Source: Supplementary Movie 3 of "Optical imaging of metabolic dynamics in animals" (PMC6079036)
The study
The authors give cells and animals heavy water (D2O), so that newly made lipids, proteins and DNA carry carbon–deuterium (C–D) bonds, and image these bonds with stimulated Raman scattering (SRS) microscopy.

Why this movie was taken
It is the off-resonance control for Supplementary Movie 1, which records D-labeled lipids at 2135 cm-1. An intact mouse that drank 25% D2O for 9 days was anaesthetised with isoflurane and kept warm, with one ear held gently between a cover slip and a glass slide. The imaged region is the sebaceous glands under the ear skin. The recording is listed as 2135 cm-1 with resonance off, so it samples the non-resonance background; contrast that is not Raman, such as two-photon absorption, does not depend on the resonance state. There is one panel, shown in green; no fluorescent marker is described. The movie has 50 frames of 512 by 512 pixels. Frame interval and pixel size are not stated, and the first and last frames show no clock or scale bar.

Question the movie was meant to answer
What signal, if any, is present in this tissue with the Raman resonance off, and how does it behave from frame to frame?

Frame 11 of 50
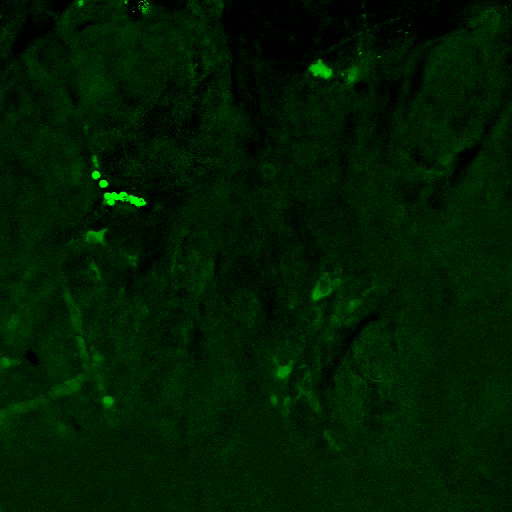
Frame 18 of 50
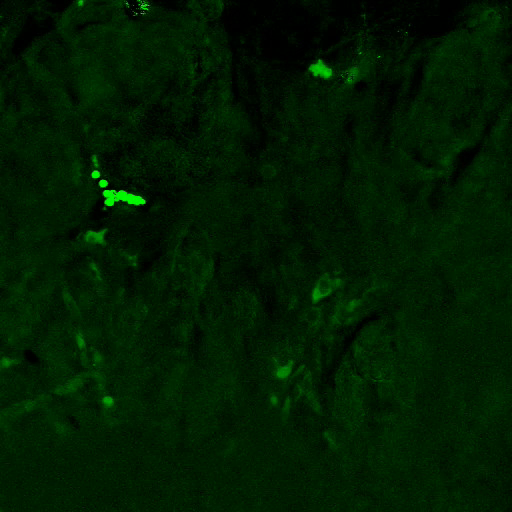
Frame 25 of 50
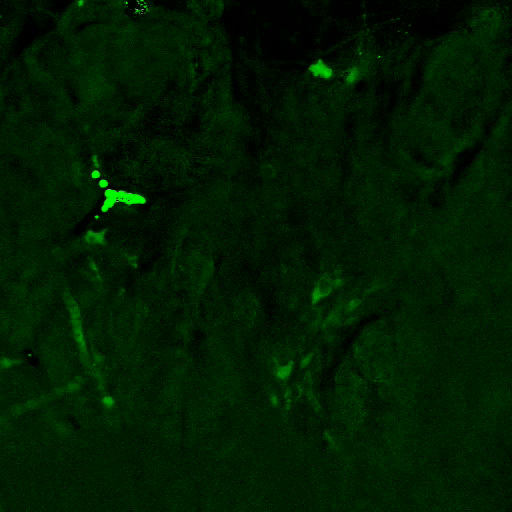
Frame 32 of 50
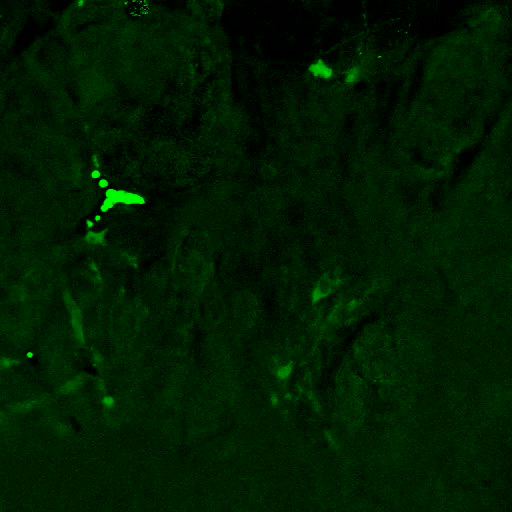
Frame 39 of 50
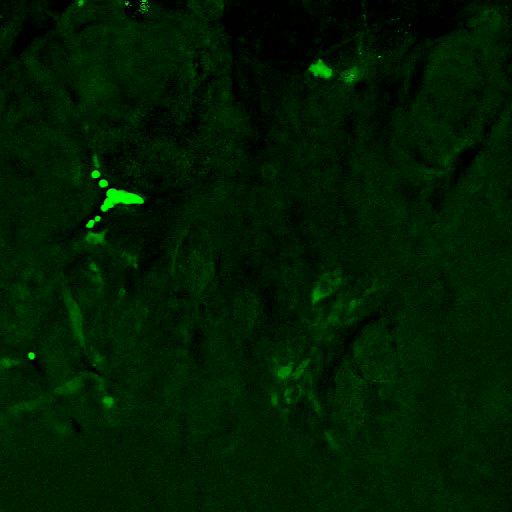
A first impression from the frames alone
Bright material nucleates at successive points along the stalled limb, with gaps left between them. Seen: a speck arises beside the plug at about frame 18-19 and is joined to it by frame 22. A second arises at about frame 23 and a third at about frame 27, each farther from the plug, and each enlarges nearly in place. The third becomes two-lobed by about frame 34, then growth slows. The steps are about 4-5 frames apart, and unchanged dark lumen separates the sites. Inference: the pattern resembles an advancing nucleation front. One product could seed the next site (released haemoglobin, heat or agonist spreading along the lumen), or each trapped cell could reach a damage threshold in turn. Arrival of whole cells fits poorly with growth from a point. Three events are too few to establish a rhythm.

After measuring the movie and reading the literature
Bright specks sprout along a stalled capillary
While a mouse ear was being scanned, one small vessel stopped flowing and three very bright specks grew one after another in its emptied part, but a fourth grew far away at the same time, so local laser damage is a likelier reading than a spreading front, although neither was tested.

No dose series, depth stack or reflectance image exists for this recording, so what the bright bodies are, and what causes them, is untested. What follows separates the pixels from the reading.

Seen. One capillary that carried red cells at the start stops, empties, and fills with saturated bodies. Three of three bodies listed by the reader are real and appear in outward order, with sustained onsets at frames 18, 23 and 27 and no false onsets at 300 background positions. They grow from a few pixels and level off. Only one of the two gaps lasts; the second and third bodies end up touching. The lumen was not unchanged: red-cell remnants faded until about frame 13, and a dark zone then moved outward ahead of the specks. The reader missed a fourth body about 150 pixels away, which starts at frame 23 with the second one. The plug itself lit at several points between frames 6 and 9.

Movie 1, of the same field, forms two more. In the first, a ring-shaped red cell develops two bright foci and becomes one compact body by frame 8-9. Both bodies are present when Movie 3 starts, so I infer Movie 3 came later.

Reading. I favour, at about even odds, repeated scanning altering stopped red-cell material site by site at 100 plus 150 mW. The count is mixed. A precursor was visible for two of six discrete bodies; three of six arose in lumen that looked dark. Four of six arose beside an earlier bright body, which favours local seeding; the distant body and Movie 1's first show only that a bright neighbour is not always needed. The outward order of three has a one-in-six chance, and the emptying zone could produce it. I did not test the spacing for significance. Vapour bubbles and axial drift of preformed bodies also remain possible.

The paper treats the blood contrast as fast two-photon absorption and a sign of life. In the passages read, neither the paper nor its reviewers mention these bodies, although Fig. 1d includes an unmarked bright spot where Movie 1's bodies form. Spotty brightening, region-dependent onset and late bubbles during repeated label-free scanning are known from PMC4208781, in brain. What remains new is the setting: one stalled skin capillary, one animal, three ordered events. It is a useful caution that resonance-off blood signal can become static and very bright, and weak evidence for a nucleation front.

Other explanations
1. Photothermal or gas microbubbles (about 20%). For: round, saturated, growing from a point in dark lumen, slight drift, plateau in size; bubbles late in repeated scanning are reported in PMC4208781. Against: they persist for tens of frames, C is lobed, B and C touch without rounding into one, and Movie 1's first body forms inside a visible cell. Not excluded: no reflectance channel.
2. Seeding front, each body triggering the next (about 15%). For: outward order, 9-11 px and 4-5 frame steps, and 4 of 6 bodies beside an earlier one. Against: D ignites remotely with B; the plug had several foci; a newly dark segment at the lower-left junction from about f32 shows no body by f50, though it may be too late to judge. D disproves only that every body needs a bright neighbour, not local seeding within the limb.
3. Arrival, tilting or axial drift of preformed bodies, including platelets (about 10%). For: single plane, centroids shift 1-3 px, and B, C lack a visible precursor. Against: gradual growth from a few pixels, stable tissue landmarks, brightness far above any starting red cell.
4. Display, registration or compression artefact (<2%). Against: 0/300 false onsets, drift at most about 0.5 px, persistence, repeat in Movie 1.

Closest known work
PMC4208781 (opened by passages): repeated near-infrared scanning in label-free multiphoton/CARS imaging gives a punctate rise in endogenous fluorescence as a photodamage marker, with several spots in living mouse cortex, different onset scan numbers in different regions, and long-lived bubbles late in scanning; it also cites earlier fluorescence rise in irradiated blood cells. Same: localised bright spots during repeated scanning. Differs: two-photon fluorescence in brain, not the SRS channel in a skin capillary. Left as new: only the setting, i.e. bodies inside a stalled skin capillary and an outward order of three of them in one limb.
PMC7221974 (listing only): oxidation products as source of autofluorescence.
PMC11406265 (listing only): capillary injury by deliberate two-photon irradiation.
Haemoglobin photoproduct work on red cells is remembered but was not found in searches 23 and 30; a lead only.

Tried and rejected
Drift and registration: too small. False onsets in background: 0/300; the first version of this test printed nothing and was rerun. Lasting gaps: 1 of 2. Steady rhythm: three onsets, intervals 5 and 4, too few. Plug as a single directional front: column onsets from x=104 to 144 are 9, 8, 7, 7, 8, 8, 9, 7, 6, (1), 6; the 1 at x=140 is pre-existing signal above 180, and the right end was among the earliest to light, so a weak right-to-left trend remains but not a clean sweep. Off-resonance only: rejected, Movie 1 makes bodies too. Not tested: significance of the adjacency of 4 of 6 bodies. Searches 23, 24, 25, 30, 31, 32, 33, 36, 38 returned no description of stepwise body formation along a capillary.

